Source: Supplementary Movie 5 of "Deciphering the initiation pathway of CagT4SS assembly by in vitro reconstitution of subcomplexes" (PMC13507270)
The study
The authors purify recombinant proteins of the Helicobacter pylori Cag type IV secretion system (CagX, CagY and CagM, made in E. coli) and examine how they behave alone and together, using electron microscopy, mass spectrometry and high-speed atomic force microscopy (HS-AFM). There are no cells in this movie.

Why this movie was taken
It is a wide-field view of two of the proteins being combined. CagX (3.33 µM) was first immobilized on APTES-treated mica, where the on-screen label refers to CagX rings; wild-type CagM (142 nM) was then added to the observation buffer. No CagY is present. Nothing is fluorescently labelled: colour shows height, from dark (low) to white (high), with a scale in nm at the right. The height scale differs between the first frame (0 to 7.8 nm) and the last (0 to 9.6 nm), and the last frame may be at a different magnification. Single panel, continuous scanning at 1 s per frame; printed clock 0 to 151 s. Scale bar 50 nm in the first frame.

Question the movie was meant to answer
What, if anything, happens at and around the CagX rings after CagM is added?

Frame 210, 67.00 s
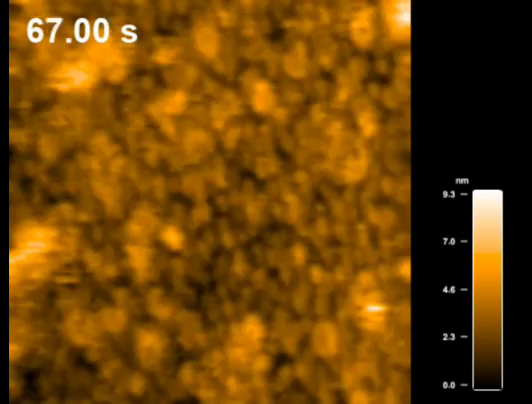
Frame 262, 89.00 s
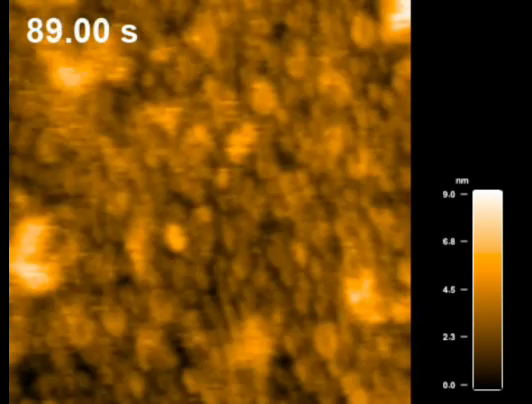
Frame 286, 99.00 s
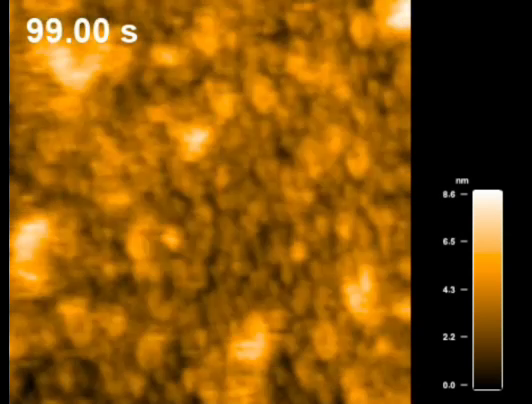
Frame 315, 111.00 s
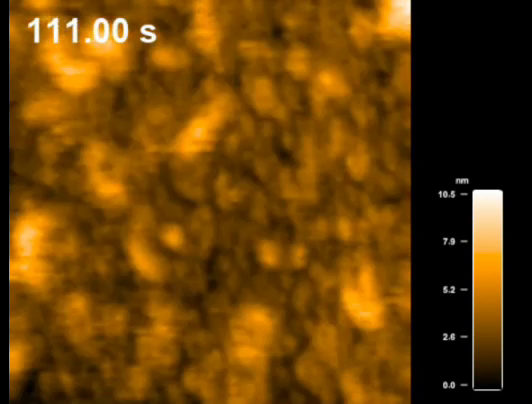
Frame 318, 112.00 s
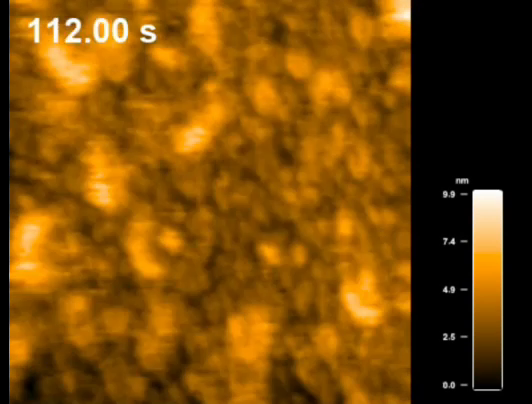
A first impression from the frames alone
The widened ring may be a larger annulus built asymmetrically over the old site, not the old ring with an even outer coat. Seen: material first appears on the lower-left side at 63-67 s, fuses with the ring by 77-82 s, forms a diagonal ridge at 92-101 s, then rounds into an oval with a shallow low centre by 112-134 s. Rim crests lie about 12-14 nm apart instead of 7. By eye, the object's centre also moves a few nanometres away from its early place relative to the ring on its right. Inference: a coat only on the outside should leave the original crests in place unless it stands taller than them. The doubled spacing instead suggests a taller surrounding wall, an expanded ring with added subunits, or a new larger annulus formed by ring-neighbour fusion. The notes favour outside addition and do not separate these.

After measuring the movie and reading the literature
CagM coats a CagX ring from one side
One protein ring grows to about four times its area because new material attaches first to one side and then wraps around it, while the central dip stays where the original ring was, which is the assembly the authors already describe.

The observation holds for this one particle. After colour was converted to height scan by scan, the bottom-row ring gains a lump at its lower left at 60 s, which spreads round the lower side by about 90 s and reaches the top at 105-110 s. The footprint grows from about 180 to about 800 nm2, while the ring on its right does not grow until about 134 s. Crests move from about 7 to 12 nm apart in x and from about 10 to 21 nm in y. The dip is real: 20 of 20 test scans, and 29 of 29 late scans at a fixed centre against 2 of 58 before.

The interpretation is half right. Growth is one-sided, so an even coat is wrong as a pathway. But wider crests do not show that the old ring was replaced. The envelope moved about 2.6 nm; the dip stays within about 1.4 nm of the original centre. In a tip model, a coat barely taller than the core moves the crests outward with the core unchanged. The authors' own averaged double ring is tallest near 12.5-13 nm radius, with the inner part a lower shoulder, which is the reader's stated exception. Fusion is disfavoured because volume in a box already holding the neighbours triples.

Not everything fits. Centre height separates core from no core only if the tip is fairly sharp; with 10-12 nm tips the models nearly converge. The measured crests are closer than the authors' profile implies. Of 13 starting rings, all gained some material, 3 were nearly surrounded, and only 2 (this ring and ring A) were so with the dip kept in place; rings E and I were temporarily covered on top. I therefore claim a fixed-centre coat for 2 of 13 rings here and one ring in Movie 6, not for CagX rings in general.

Controls agree by eye only: CagM alone on APTES makes mainly filaments before rings, and the NTD-EK mutant shows no completed annulus.

The paper already contains this. Supplementary Fig. 4 circles this very particle, the response to reviewers says CagM binds CagX rings one by one in individual sectors, and the Fig. 2b legend describes open ends that later close.

Untested: that the added material is CagM (no label) and that the CagX core is intact (no inner rim resolved). The measurements support the authors' account and reveal no new mechanism.

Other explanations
1. Expanded CagX ring or new hollow annulus replacing the old one. For: crest spacing fits equally well. Against: for tip radii 6-8 nm and a crest radius of 6.5 nm the model centre falls to 0.4-1.4 nm; measured 2.2-2.5. This test weakens with blunt tips: at 10-12 nm the coreless models give 1.5-1.9 nm, close to the data. The bare ring's width (12.5 x 19 nm) favours a tip of about 6 nm or less (15.5 x 18.5 modelled at 6; 17.5-18.5 x 21.5 at 10-12). About 12%.

2. Fusion with a neighbour already on the surface. For: growth starts beside other material. Against: volume in a box already containing the neighbours triples, 494 to about 1,450 nm3. About 4%. A pre-assembled CagM arc landing from solution is still CagM addition.

3. CagM aggregate or arc on APTES over the site, not bound specifically. For: lumps appear over much of the field, CagM alone makes filaments on APTES, and rings E and I were covered on top. Against: closure around the original centre here and at ring A. About 8%.

4. Drift, display scaling or tip change. Against: the right-hand ring kept its size until about 134 s and heights were rescaled for each scan. About 1%.

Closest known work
PMC13507270 (opened in passages, the source) is nearest: same object, same sequential one-sided addition, same taller outer part. Left as new: only measurements on this particle (crest spacing in two axes, fixed dip against shifted envelope) and the count of 13 rings.

PMC7511236 (opened in passages): cryo-EM of native core complexes including CagM with CagX/CagY; static, no assembly in time.

PMC11024343 (abstract only): cap lost but periplasmic ring kept in cagM and cagT mutants.

PMC4381977 (abstract only): real-time AFM of suilysin pores; a different protein, no pre-existing ring being coated.

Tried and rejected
Dip as selection noise: rejected by the even/odd and fixed-centre tests. The even/odd minimum search on early W ran onto the search edge in both attempts and was not used; fixed-centre values replace it. The first Movie 6 hole track jumped to the search border and was replaced by a constrained search. W centroids before 50 s include the blob below, so 40-57 s at a higher threshold was used. Redistribution from neighbours: rejected. Claim that centre height alone excludes an expanded ring: narrowed after the blunt-tip models. Sector counts for the 13 rings use the same threshold everywhere and may include neighbouring aggregates.

